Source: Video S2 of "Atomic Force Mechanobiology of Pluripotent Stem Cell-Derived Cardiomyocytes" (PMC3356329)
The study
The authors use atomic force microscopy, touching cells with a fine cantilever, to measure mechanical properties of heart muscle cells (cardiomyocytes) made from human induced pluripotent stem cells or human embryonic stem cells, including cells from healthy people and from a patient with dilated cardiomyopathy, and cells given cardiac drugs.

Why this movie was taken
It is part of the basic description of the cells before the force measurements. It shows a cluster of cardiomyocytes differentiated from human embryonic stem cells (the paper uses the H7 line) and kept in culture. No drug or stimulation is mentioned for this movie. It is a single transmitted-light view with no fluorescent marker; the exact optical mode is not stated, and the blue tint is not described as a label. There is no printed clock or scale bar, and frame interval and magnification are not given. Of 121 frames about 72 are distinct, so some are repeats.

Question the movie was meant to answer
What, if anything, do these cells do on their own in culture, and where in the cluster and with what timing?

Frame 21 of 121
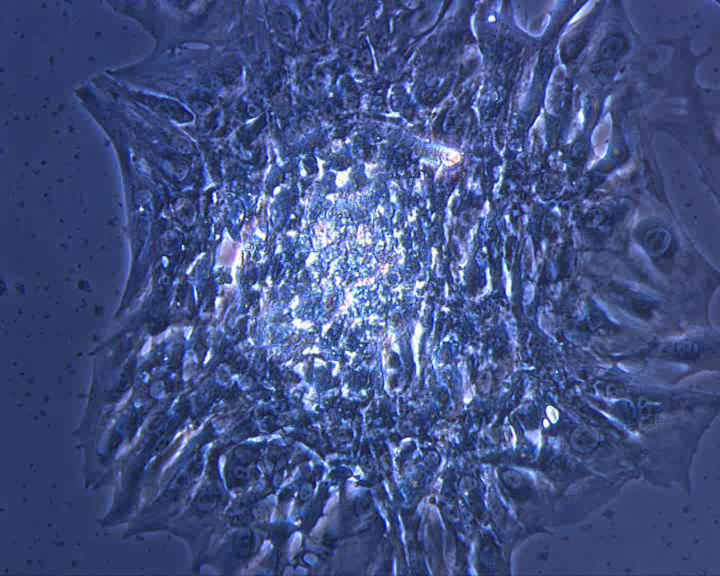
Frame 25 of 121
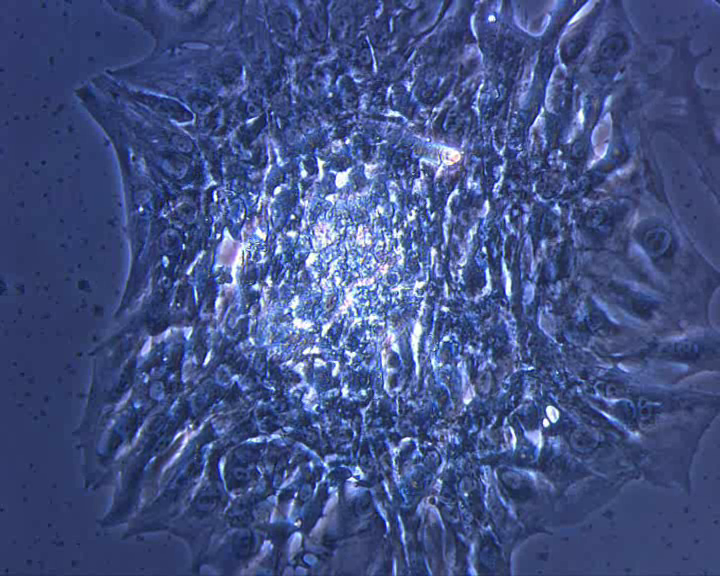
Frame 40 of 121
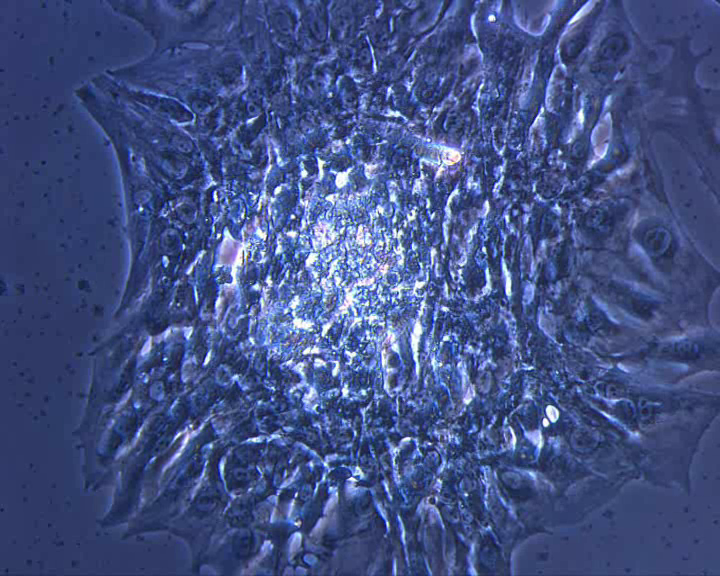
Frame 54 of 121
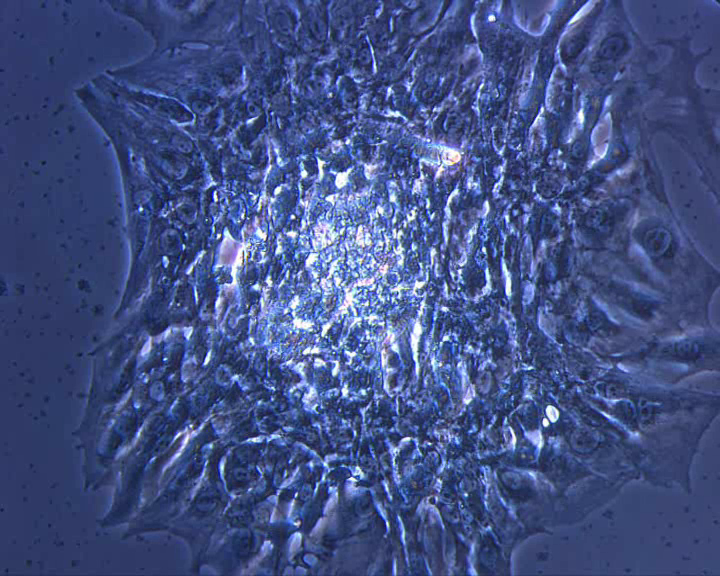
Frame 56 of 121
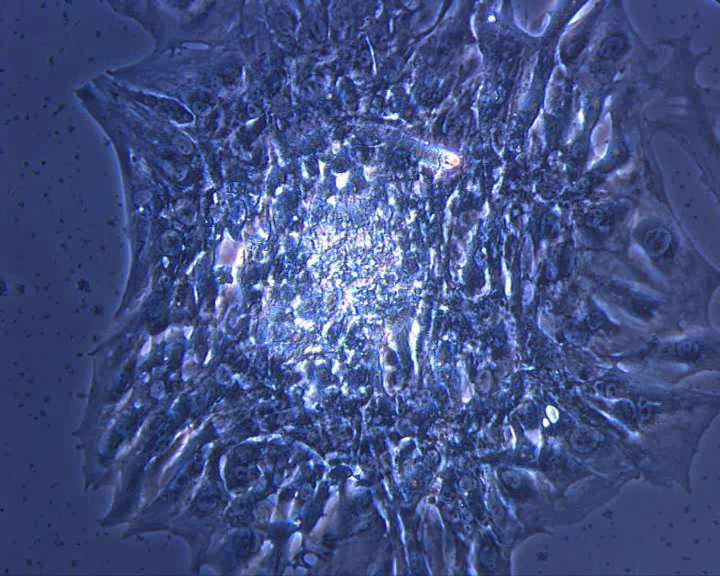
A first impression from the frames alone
The core briefly spreads beyond its resting size while its surroundings are still shortened. Seen: in all three beats the core features sit slightly outside their resting positions while the border and inner skirt are still drawn inward, and the extra spread then fades. Established knowledge: at cell scale in medium, inertia is normally negligible, so a spring-like rebound past rest is not expected from momentum alone. Inference: something probably pulls the core outward, most simply border cells that are still contracting, so that early-relaxing core cells are stretched in late systole. Viscoelastic redistribution of strain or a thickness and focus change is still possible. If core cells are stretched once per beat, this could affect stretch-sensitive channels and their maturation.

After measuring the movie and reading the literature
Heart-cell cluster centre briefly over-spreads each beat
In all three beats of one filmed heart-cell cluster, the centre relaxes early and briefly covers about 1% more area than at rest while some patches around it are still shortened; why it does so was not tested.

What is not tested comes first. The movie has no force, calcium, voltage, sarcomere or height signal, so it cannot show that border cells actively pull the core. The one directional test available did not support it: sectors where the surround is drawn in more do not have a core that moves out more (r 0.37), and the sector with the most inward surround has a core moving slightly inward.

What is seen is clear. In 3 of 3 beats of one cluster, the core draws together by about 8% in area, re-lengthens quickly and overshoots rest by 1.34, 1.35 and 1.19% at frames 21, 64 and 107, then returns to zero. Rest frames scatter by 0.06%. The spatial map repeats between beats (r 0.92-0.97), with 49 of 72 strongly contracting core patches above +0.3% in every beat. Colour channel, reference frame, line field, blur and frame blending do not explain it.

At those frames 3 of 5 chosen outer patches are still shortened and 2 are not. Strong shortening covers only 35 of 759 surround points. The upper patch goes on shortening while the core lengthens, but it is still about 1% short when the core is back at rest. The pale flank is stretched through the whole contraction, not only late. So the first reader's observation holds, with "surroundings" narrowed to a few patches.

The best reading is a mismatch in twitch duration, with the core letting go first (about 70%). A toy chain overshot only when its surround relaxed later, in 9 of 9 settings against 0 of 9 for synchronous and 0 of 9 for core-only contraction; an earlier version with heavy drag overshot in no case. This shows that the idea could work, not that it does. Flattening of a thick core and nonlinear passive recoil remain open. Effects on stretch-sensitive channels or maturation are speculation.

The other movie, an iPSC-derived cluster, shows no core-wide overshoot (0 of 1). The effect is therefore reported for one cluster only.

The source paper uses the movie only to show spontaneous beating, and none of its five figures shows this cluster. The nearest paper, PMC7511828, already reports that relaxation in cardiomyocyte sheets is fastest in the centre and that the centre may be passively stretched. PMC9299844 models stretching by neighbours on rigid surfaces. What is left as new is the measured areal excess above rest: a real, modest new case of a known kind.

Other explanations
1. Focus or flattening of a thick core: about 12%. Blur alone gives no strain and sharpness at overshoot matches a frame with near-zero strain; opposite signs in core and surround exclude a global magnification change. No z data, so flattening of a mound cannot be separated from in-plane stretch.
2. Passive viscoelastic redistribution or fluid return: about 14%. Linear Maxwell models gave the opposite sign in 9 of 9 settings; nonlinear and poroelastic cases were not tested. Upper-patch shortening might partly be squeezing by the expanding core, and the weak directional match leaves room for this.
3. Stochastic sarcomere popping (as in PMC13574337): about 2%; the same map in 3 beats argues against random events.
4. Codec, blending, interlace or drift: about 1%.
5. Inertial rebound: under 1%, established overdamped mechanics.

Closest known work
Nearest: PMC7511828 (opened): in hiPSC-CM sheets relaxation is fastest in the centre and spreads outward; authors write "the central region may be passively stretched". Same: early central relaxation and proposed central stretch. Left as new here: a measured areal excess above rest, in one hESC-CM cluster.
PMC9299844 (opened): multiphasic regional contraction of hiPSC-CM monolayers on rigid surfaces despite uniform action potentials; model cells stretched by stronger neighbours. Differs: variation in calcium amplitude, no mapped core.
PMC4700458 (opened): hESC-CM clusters with distinct regions of long and short action potential; no mechanics.
PMC13574337 (opened): sarcomeres over-extend past rest late in contraction, but myofibrils never elongate past rest; subcellular.
PMC8393947 (opened): paradoxical lengthening and post-systolic shortening in whole hearts, with active versus passive unresolved.
PMC10643565 (opened): 3D cluster contractility method; passages found do not report this.

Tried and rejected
Blur, blending, field, colour channel and reference choice as causes. Codec refresh at frame 76. A first toy model with too much drag was uninformative, with 0 of 6 cases overshooting, including the late-annulus case; it was replaced by a lower-drag implicit version, which was a change made after seeing that result. Directional matching did not support the pull idea. Core-wide overshoot in Video S1: negative. Literature searches for cluster areal overshoot: none found. Not possible with these files: traction force, calcium or voltage imaging, troponin staining, focal stacks.

